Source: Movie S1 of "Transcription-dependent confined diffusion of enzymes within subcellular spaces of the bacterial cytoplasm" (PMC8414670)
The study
The authors use single particle tracking to study where the four riboflavin synthesis enzymes are, and how they move, in the cytoplasm of live Bacillus subtilis. One of them, RibH, is known to form 60-subunit capsids that can enclose another enzyme, RibE.

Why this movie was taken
It is an example of the raw tracking data. Exponentially growing cells make RibH fused to the yellow fluorescent protein mVenus from the original gene locus, as the only source of RibH. Single panel: grey/white is mVenus signal (laser about 514 nm); red lines are computed trajectories (u-track) of detected spots. Cells lie under an agarose pad; cell outlines are not drawn. Frames are 13.76 ms apart (12 ms integration), played in real time at about 72 frames per second. Camera pixels are 100 nm; cells are 2-4 µm long. No scale bar or clock. The caption says 1000 frames but this file has 101; the companion ΔribE movie is listed as 100 frames, so a swap cannot be fully excluded.

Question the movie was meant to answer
Where are RibH-mVenus spots in the cells, and how do they behave from frame to frame?

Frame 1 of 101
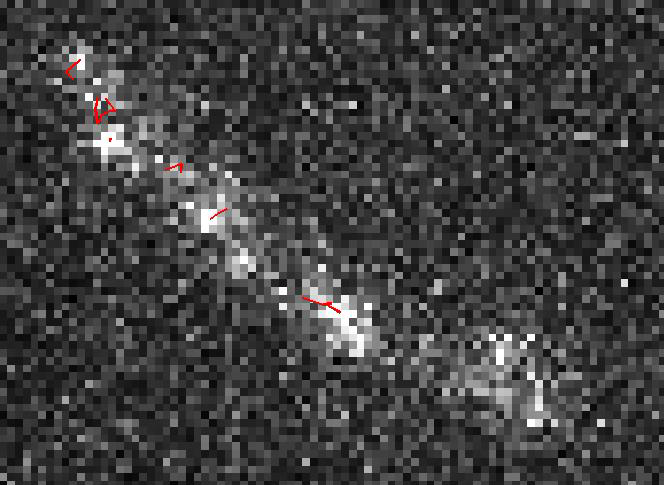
*Bacillus subtilis* makes riboflavin with four cytoplasmic enzymes. RibH (lumazine synthase) forms the last intermediate and RibE converts it to riboflavin, and RibE can sit inside a 60-subunit RibH capsid, which probably shortens the intermediate's path between the two. Here every RibH carries mVenus, so fluorescence reports where RibH is. The movie tests how freely it wanders. In other work with RibH-mVenus, a fast population at about 0.9–1.05 µm²/s was read as free pentamers and one at about 0.35 µm²/s as capsids (PMC9048828). At this frame rate those would typically step about 0.23 and 0.14 µm, so single steps will separate them poorly.

At this moment RibH is unevenly distributed: several compact foci are strung along a diagonal band about 5 µm long, with fainter signal between them. That length suggests a chain of two cells or one dividing cell, though without outlines neither septa nor poles can be placed from one frame. A broader, dimmer patch beyond the band's end probably belongs to another cell. A focus could be a labelled capsid, a cluster, or a few unbleached molecules; size cannot distinguish them, because all would be blurred to the diffraction limit.

The tracks already differ, from a near-point on one bright focus to steps of several hundred nanometres, hinting at unequal mobility. As multi-step paths exist in the first frame, they must include positions from other time points.

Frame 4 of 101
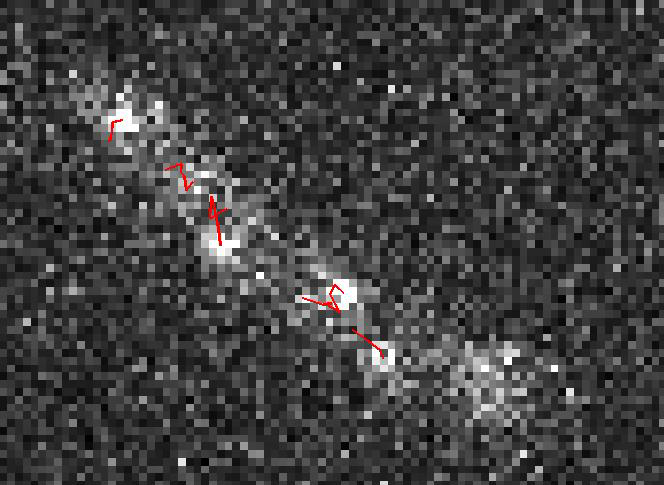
RibH particles are moving back and forth inside a band that itself stays put, as expected of diffusion in cytoplasm. In about 41 ms, the particle near the middle of the band moves roughly 0.3 µm one way, reverses by about 0.4 µm, then goes another 0.2 µm. A newly tracked particle near the band's end is linked across one step of about 0.45 µm, then one of only about 0.1 µm. The long step spans the dim notch where the band ends: its start is on a focus at the band's end, and its finish on a focus at the near edge of the outer signal. It may therefore be a wrong link between neighbouring particles. Elsewhere such uneven steps fit random thermal motion, with or without brief confinement.

The near-point track I took as a hint of low mobility had probably only just begun: it now extends by 0.1–0.2 µm per frame. Two tracks near the other end have stopped, through bleaching, defocus or missed detection. Tracks lengthen at their tips, so tails present at the start record earlier movement. Otherwise the dim patch beyond the band remains untracked.

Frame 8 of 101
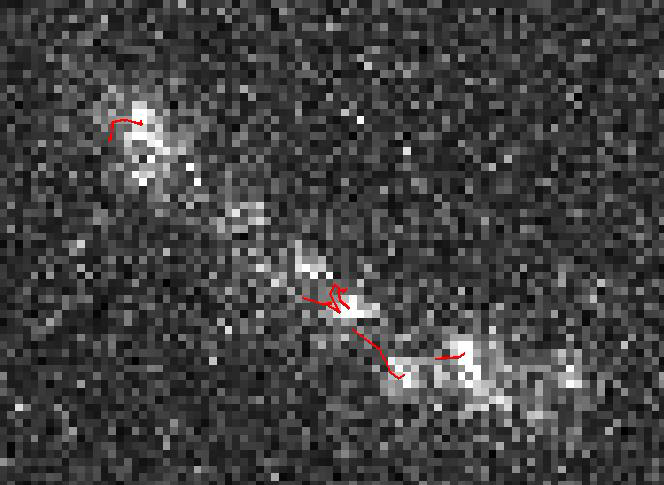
RibH particles in the same cytoplasm differ in mobility over these 55 ms. The bright one two-thirds along the band keeps to a patch of about 0.3 µm, mostly moving 0.1–0.2 µm per frame, while the mid-band particle takes three steps of about 0.2 µm and changes direction. Steps this short do not by themselves show a large particle: from published rates, a capsid would typically step about 0.14 µm in this time and a free RibH pentamer about 0.23 µm (PMC9048828), and position error adds to both. Four frames also cannot separate slow diffusion from trapping.

The mid-band particle's track then ends, leaving a dimmer patch, so it probably bleached partly or left focus. The particle at the upper end barely moves, steps about 0.2 µm, then pauses.

Beyond the band, RibH previously too diffuse to track now forms compact foci, and one is tracked. This took one or two frames, too fast for new synthesis, so particles probably came into focus or blurred less. The signal almost reaches the band, making another cell in the chain plausible.

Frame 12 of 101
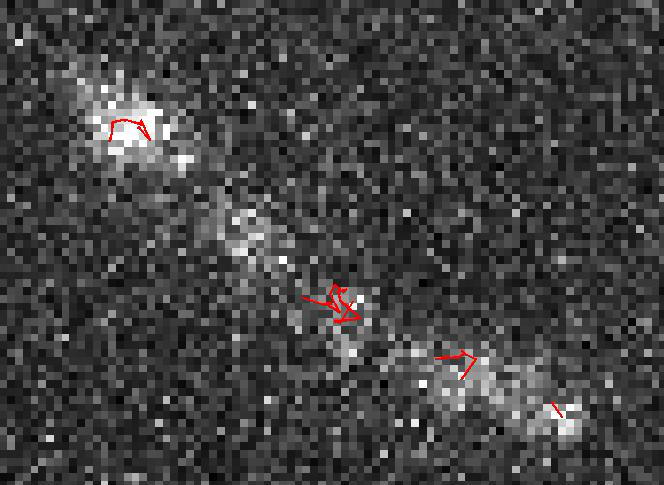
RibH particles keep jostling locally on both sides of the dim notch at the band's end. Over these 55 ms, the particle whose track began at that end advances farther into the outer signal, turns, then loses its track. All these positions already lie beyond the notch; the only link across it is the single 0.45 µm step made earlier, more likely a wrong join between foci on either side than movement through shared cytoplasm. RibH falls to a minimum there and the axis of the signal bends, as expected where two cells meet.

The bright particle two-thirds along shows why four frames were too few to infer trapping: its steps vary from under 0.1 to about 0.35 µm, with reversals, yet it ends near where it began. The tracked outer particle similarly lingers, then moves about 0.3 µm as its compact focus gives way to diffuse signal. Slow diffusion of capsids or smaller RibH assemblies would fit, with or without brief confinement.

RibH signal at the upper end dims, then brightens within one frame, too fast for synthesis; overlapping particles probably shift focus or blink. Another tracked focus appears at the far outer end.

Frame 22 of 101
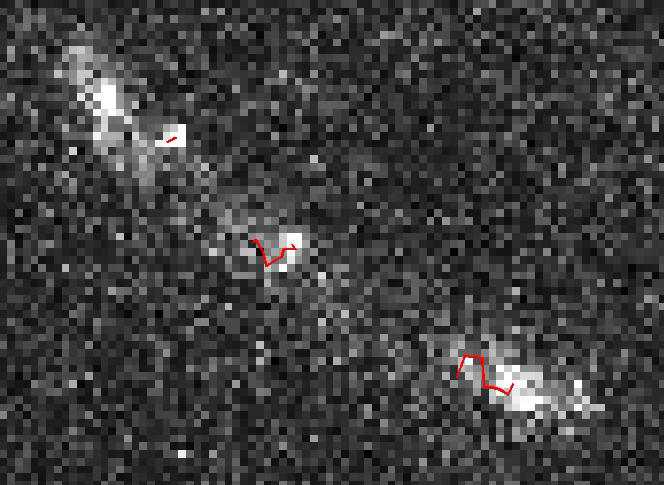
RibH particles continue to diffuse slowly over these 138 ms, with one set giving way to another. The long-followed particle two-thirds along stays within about 0.8 µm until its track is lost, after some 250 ms in all. A random walk of roughly 0.2 µm per frame would spread about that far, so trapping is not required, though brief pauses remain possible. The upper-end particle also lingers within about 0.5 µm before its track ends, and so does one at the far outer end.

Meanwhile, a mid-band particle zigzags about 0.5 µm down the band, and one in the outer signal takes steps of 0.15–0.35 µm, ending about 0.7 µm outward. A compact focus separates from the upper-end signal within a few frames, more likely by movement or refocusing than by new capsid assembly.

No track crosses the dim gap before the outer signal, and the signal spans about 8 µm. Since cells here are 2–4 µm long, at least two are present, and the gap is the natural place for their junction.

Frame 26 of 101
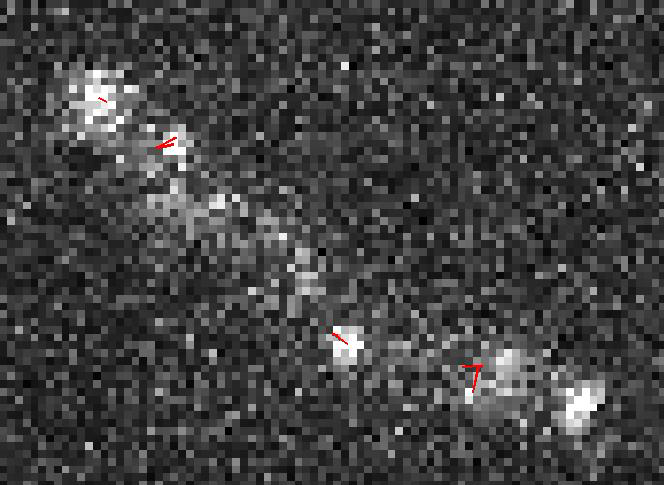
RibH particles keep diffusing locally, and over these 55 ms both cells in the chain gain a bright focus near an end. In the dim stretch below mid-band, within about 0.4 µm of the band's own end, a focus appears within one frame, sharpens, and is tracked through steps of about 0.1 and then 0.25 µm. Movement into focus, or less blur during the exposure, explains this better than capsid assembly. This stretch belongs to the band, so its filling says nothing against a cell boundary at the notch farther out, which stays dim. RibH-mVenus accumulates at poles and is depleted over nucleoids in other work (PMC9048828).

In the outer signal, an untracked bright focus splits from the RibH around the middle and moves roughly 0.5 µm outward in three or four frames, becoming compact as it reaches the far end. Ordinary diffusion can carry a particle that far. One track there gives way to another with steps of 0.25–0.35 µm.

The mid-band particle hovers within about 0.2 µm, steps outward and is lost, leaving haze that could be defocused capsids or faster free pentamers. The particle near the upper end moves about 0.3 µm, pauses, then largely retraces its path.

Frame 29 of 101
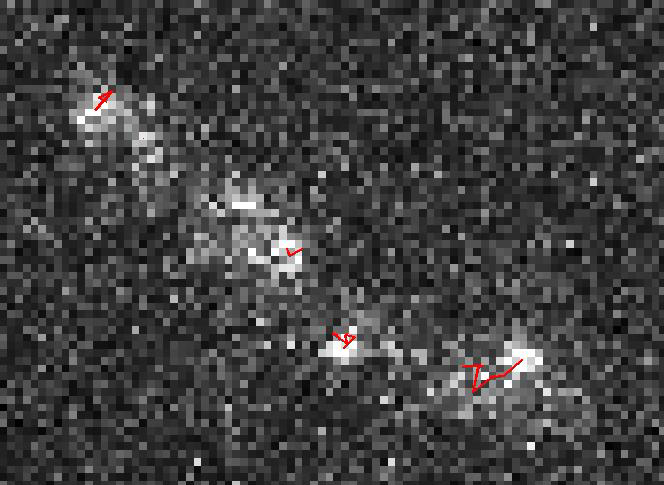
RibH particles show a wide range of mobility over the same 41 ms. The focus in the dim stretch stays compact and takes steps of only about 0.1–0.15 µm, keeping within about 0.3 µm since it was first tracked. Something large, such as a capsid or cluster, would move like this, and so few steps do not require an anchor. In the outer signal, three successive steps of 0.2–0.3 µm in much the same direction carry a track about 0.7 µm outward. Free diffusion can give such a run by chance, but RibH was already bright where the track ends, so it may have been linked to a neighbour.

At mid-band, diffuse RibH gives way to a tracked focus within one frame, while the untracked far-end focus persists and then vanishes between two frames. Defocus, blinking or bleaching fits that loss better than capsid disassembly. The upper-end particle moves back and forth over about 0.3 µm as its surrounding signal dims.

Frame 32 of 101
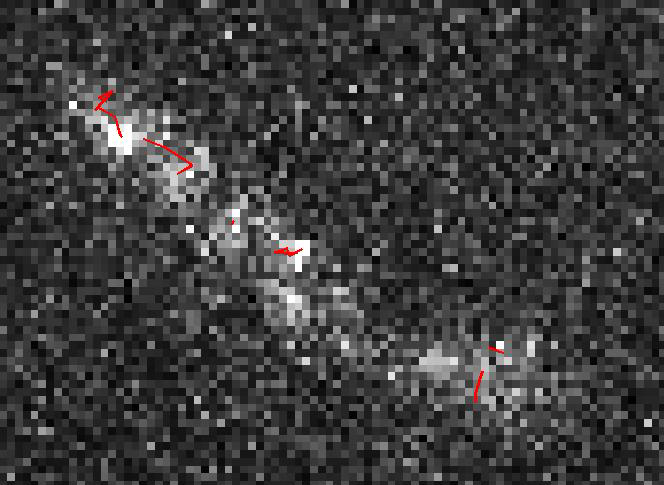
RibH particles continue to wander locally, and two at the upper end now move down the band. Over these 41 ms, the upper-end particle takes two steps of 0.2–0.3 µm that way as a compact focus. Its newly tracked neighbour goes about 0.3 and then 0.4 µm, then turns back by 0.2 µm. That reversal fits diffusion better than directed transport. The mid-band particle moves back and forth within about 0.35 µm, while an untracked focus appears below it.

For one frame, haze joins the upper end to mid-band over roughly 4 µm, about one long cell, then foci stand out again. Changing focus or motion blur probably explains this; a thin septum would not show.

The slow particle in the dim stretch is lost between two frames, by bleaching, blinking or defocus. Faint RibH then lies farther outward, without a linking track. In the outer signal, the long run ends as its focus dims, and new tracks start nearby.

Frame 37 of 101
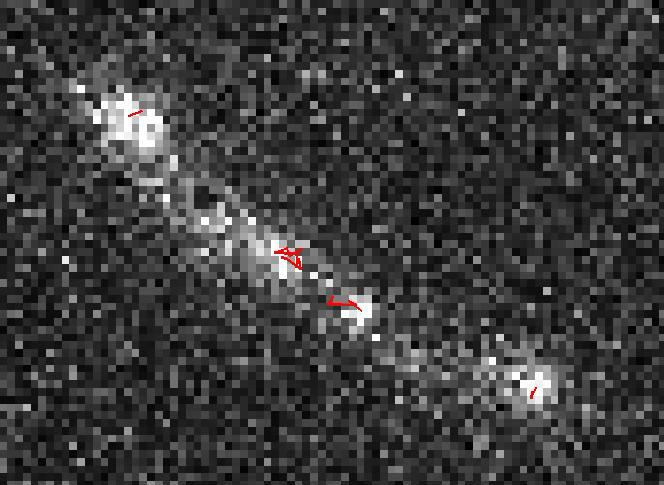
RibH particles keep jostling locally, and over these 69 ms the mid-band one is the best case for restricted motion so far. It stays within about 0.4 µm, turning back repeatedly, as it did before. A random walk with 0.2 µm steps would probably spread somewhat farther, but position error on a faint spot also mimics back-and-forth motion, so confinement remains only possible.

Below it, RibH again becomes a tracked focus where signal was faint. It takes one step of about 0.3–0.4 µm between short ones of about 0.1 µm, consistent with a slowly diffusing capsid or cluster.

At the upper end, the second particle turns down the band again and is lost. Two foci then lie side by side before RibH fills a patch about 0.8 µm across. Several nearby particles probably overlap there, which would help explain why the longer track ends and a short one begins; fusion is not needed. Farther out, scattered signal gives way to a compact, tracked focus within two frames, probably through refocusing or reduced blur.

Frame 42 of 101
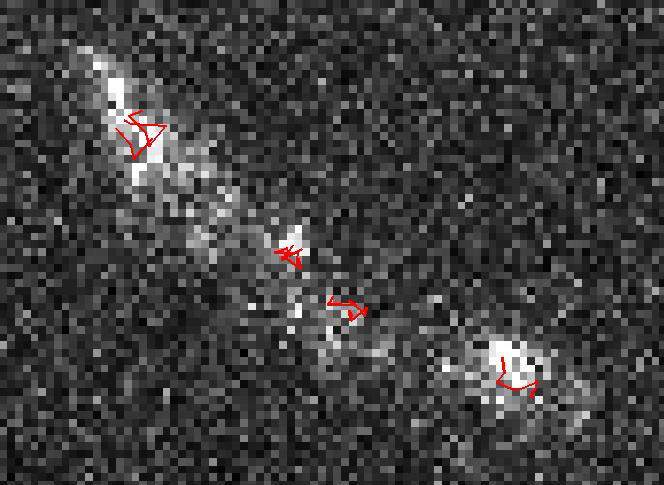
RibH particles keep diffusing, and the upper-end patch now separates, which supports overlap of several particles rather than fusion. Over these 69 ms its signal opens into separate bright spots and a second track begins. Both particles take steps of 0.2–0.35 µm, one with a jump of about 0.5 µm, and their paths cross, so some links may be swapped. RibH then also stretches toward the far upper end as a narrow streak, probably a particle blurred by motion or several in a row.

The mid-band particle still stays within about 0.4 µm, strengthening the case for restricted motion, although its short steps could also come from slow diffusion. Its neighbour below fades into haze while still tracked, making its latest positions less reliable.

In the outer signal, a particle moves about 0.5 µm back toward the band, then turns sideways. This is opposite to the earlier outward run, as expected of random diffusion rather than directed transport.

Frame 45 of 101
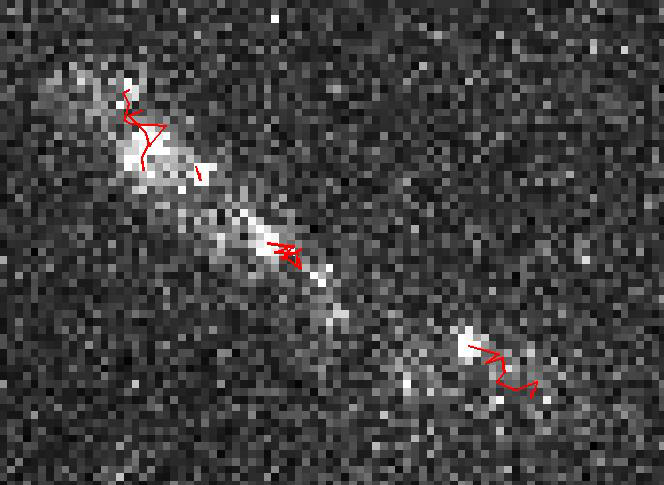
RibH particles continue to diffuse slowly, and over these 41 ms the mid-band case for restricted motion weakens. After hovering as a compact focus within about 0.4 µm, the mid-band track steps roughly 0.35 µm toward the upper end, where RibH now forms an elongated streak. Either the particle moved off along the cell axis, so any earlier trapping was brief, or the track switched to a particle in the neighbouring haze.

The outer particle dims and then reappears as a compact focus, taking one step of about 0.4 µm toward the band. It is now about 1 µm from where its track began, so this particle is not anchored, although its dimming makes that link less certain.

At the upper end, one particle advances about 0.3 µm toward the far end, another lingers behind, and a third focus begins to be tracked beside them. One path is rejoined after a break, so identities there stay doubtful. The track below mid-band is lost, leaving faint untracked foci nearby.

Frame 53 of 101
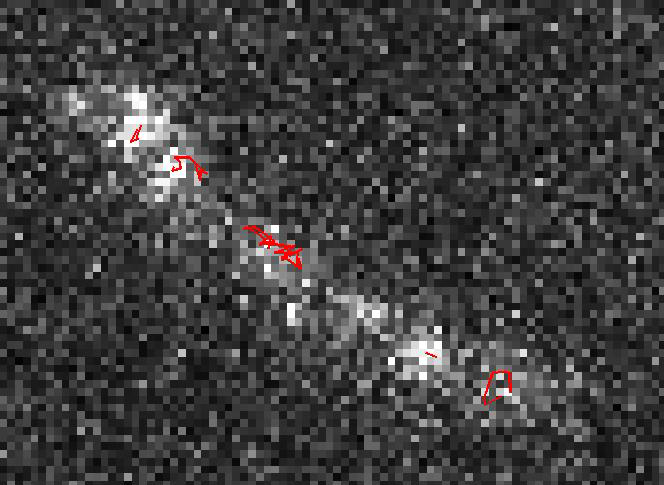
RibH particles keep diffusing slowly, and over these 110 ms the mid-band case for trapping weakens further. The mid-band particle continues toward the upper end, then reverses and retraces its path to near its old patch, so its whole track spans about 0.9 µm along the band. A RibH particle wandering freely along a cell could do this, with at most a brief pause earlier. Its focus is faint around the turn, so a wrong link to a neighbour is still possible.

The outer particle takes another step of about 0.4 µm toward the band, reaching about 1.3 µm from its origin before its track ends. A focus tracked soon afterward lies slightly farther along the same course and may be the same particle; it is still some 0.7 µm short of the notch. Another outer particle makes a loop of steps of 0.2–0.4 µm, showing no preferred direction.

RibH foci appear and fade in the dim stretch until bright signal flanks the notch on both sides, yet the notch itself stays dimmer, as a junction between cells should. At the upper end, one crowded track is replaced by a short one, while the third particle's track runs on.

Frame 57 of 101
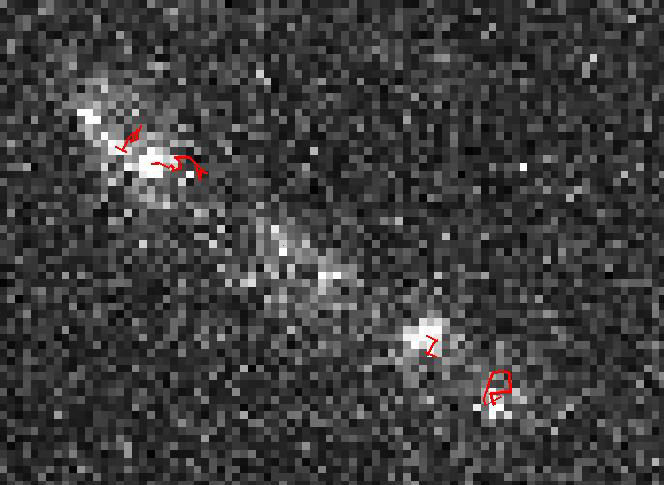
RibH particles at mid-band and elsewhere now behave differently over the same 55 ms. The long-followed mid-band particle is lost within one frame, leaving haze about 1–1.5 µm long in which only a single-point detection appears at the end. Bleaching or defocus of a few molecules or capsids, over a background of dimmer or faster RibH, probably explains this better than capsid disassembly.

At the upper end, one particle barely moves for two frames, then takes two steps of about 0.15–0.2 µm toward the far end while staying a bright, compact focus. Its neighbour shifts by a similar distance, and their signals nearly merge, probably through overlap.

The outer particle that looped now takes shorter steps, about 0.1–0.2 µm. The other outer focus dims, then brightens, and lies about 0.2–0.3 µm from its start, with its track still running. Slow diffusion can give both, so four steps do not show a switch to binding.

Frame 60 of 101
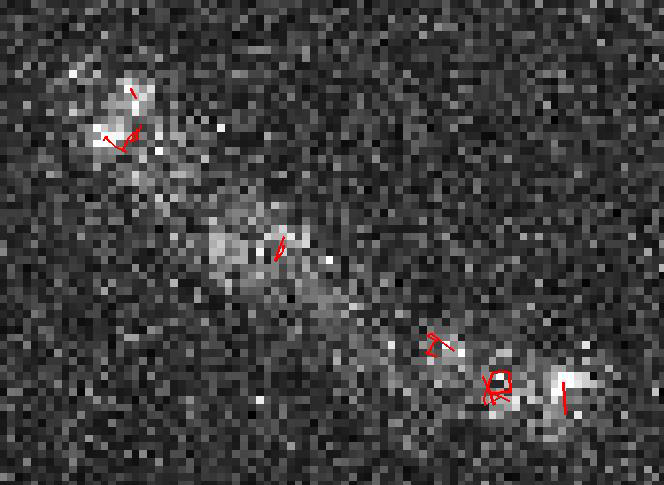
RibH particles keep diffusing locally, and over these 41 ms the outer looping particle shows that its recent short steps were not lasting capture. It jumps about 0.3–0.4 µm, turns back, then moves off sideways, staying within roughly 0.5 µm overall. Its inner neighbour moves about 0.1–0.2 µm, then about 0.25 µm outward while dimming. Farther out, weak RibH signal becomes a bright focus with a 0.4 µm first step, probably through refocusing, although this could link two different particles.

At mid-band, the single detection becomes a track that hovers within about 0.3 µm, so the haze did contain at least one particle slow enough to follow, possibly a capsid, though two or three steps cannot identify it. RibH beside it spreads from spots into a diffuse patch.

The nearly merged upper-end signals separate, supporting overlap rather than fusion. The brighter particle blurs and is lost, its neighbour steps about 0.3 µm toward the far end and pauses, and a new track starts nearby.

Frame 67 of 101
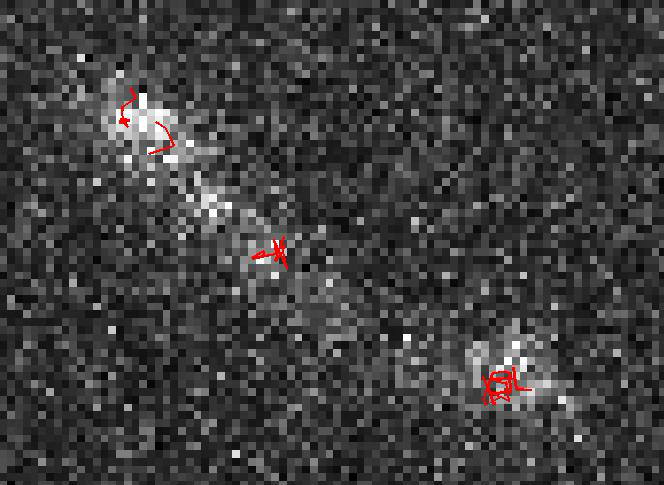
RibH particles keep diffusing slowly, and over these 96 ms the outer looping particle becomes the better candidate for restricted motion. Since frame 53, about 190 ms, it has stayed within roughly 0.6 µm, although free steps of 0.2–0.3 µm would probably have spread it nearer 1 µm. It sits near the middle of the outer cell, more than 1 µm from either end, so a pole cannot be hemming it in. The side walls of a cell under 1 µm wide, or DNA on either side, could. Position error could also inflate its steps, its signal fades partway, and its last steps lead outward.

The mid-band particle hovers within about 0.4 µm, then jumps about 0.35 µm sideways and makes short steps there, so any holding was again brief. At the upper end, one particle travels about 0.5 µm, then jitters by only about 0.1 µm, while a new neighbour takes progressively shorter steps toward it. Chance or position error could explain both.

Untracked RibH briefly forms a patch, then a streak reaching mid-band, then a focus, probably through blur and refocusing. The inner and far outer tracks end.

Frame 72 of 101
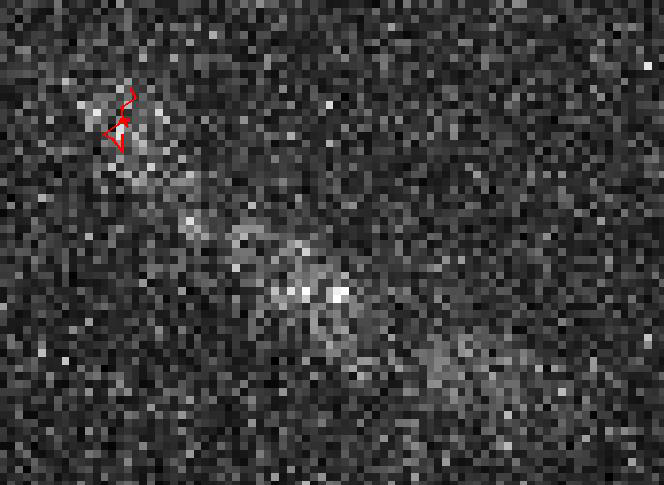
RibH particles keep diffusing, and over these 69 ms the upper-end particle ends its jitter: it steps about 0.3 µm outward, pauses, moves about 0.25 µm down the band, then partly retraces its path. That pause was therefore no lasting attachment. Its neighbour holds within about 0.1 µm until its track ends, yet a compact focus persists nearby for another frame, so the loss was probably a missed link rather than bleaching.

The mid-band particle steps about 0.4 µm toward the upper end and is lost. Untracked RibH then brightens farther down the band, possibly a different particle. The outer looping track also ends, but a bright focus remains within about 0.5 µm, leaving its apparent confinement untested.

In the last frame, the upper and outer foci both fade into haze, and RibH signal in each cell falls by roughly a quarter while the background is unchanged, so this is a real drop rather than display scaling. Near-simultaneous loss in two cells is unlikely to be capsid disassembly; a shared change of focus, blur or bleaching fits better.

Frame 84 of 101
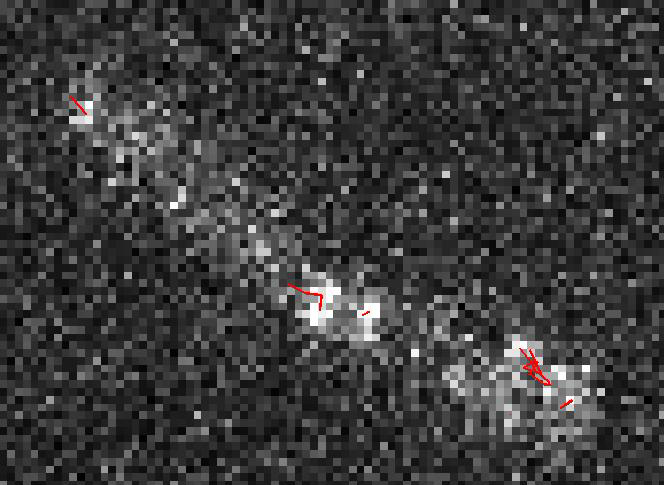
RibH particles keep diffusing over these 165 ms. The outer signal brightens again within two frames of fading, while the band stays about a fifth dimmer until roughly frame 81 before it recovers. Recovery in both argues against permanent loss, and a change of focus or blur explains it better than disassembly or bleaching alone. The particle tracked in the new outer focus may not be the earlier one. It shuttles within about 0.3 µm, moves outward, then retraces its path past its start, mostly along the cell axis. Its span of about 0.6 µm is somewhat less than free steps of 0.2–0.3 µm would probably give, so the nearby cell end or the nucleoid may hem it in, but this is one short, noisy path among overlapping neighbours.

The mid-band particle loops within about 0.5 µm and is lost. Just beyond it, two bright foci appear in the formerly dim stretch toward the band's end: one takes steps of 0.2–0.3 µm, while the other moves only about 0.1 µm, so RibH mobility again looks unequal among close neighbours.

At the upper end the old track ends, a new one runs about 0.4 µm toward the far end and is lost, and a compact focus later appears there, with no link to show that it is the same particle.

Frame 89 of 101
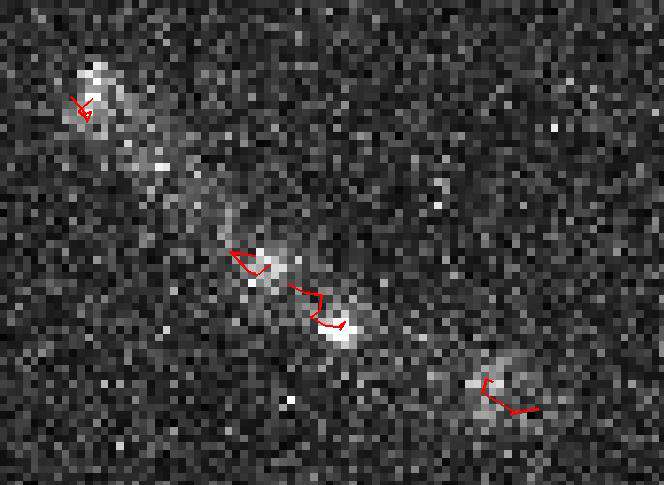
RibH particles keep diffusing slowly, and over these 69 ms two unequal neighbours in the formerly dim stretch converge. The slower one stays within about 0.15 µm for four frames while the other approaches in steps of about 0.2 µm. Their signals then join, the slow track ends, and one compact focus remains. Two capsids or clusters overlapping before one bleaches or leaves focus would look like this, so fusion is not needed, and the slow particle's brief hold does not establish an anchor.

In the outer signal, the shuttling particle is lost after staying in its old patch. A second particle moves about 0.7 µm toward the band, and a bright focus appears at its track's end just as the shuttling track vanishes. The two identities may therefore have been swapped, and the shuttler's apparent confinement stays unproven.

At mid-band, RibH again yields a tracked particle, with uneven steps of 0.2–0.45 µm and a reversal. The upper-end particle jitters within about 0.3 µm, while its neighbour lingers, jumps about 0.3 µm and is lost.

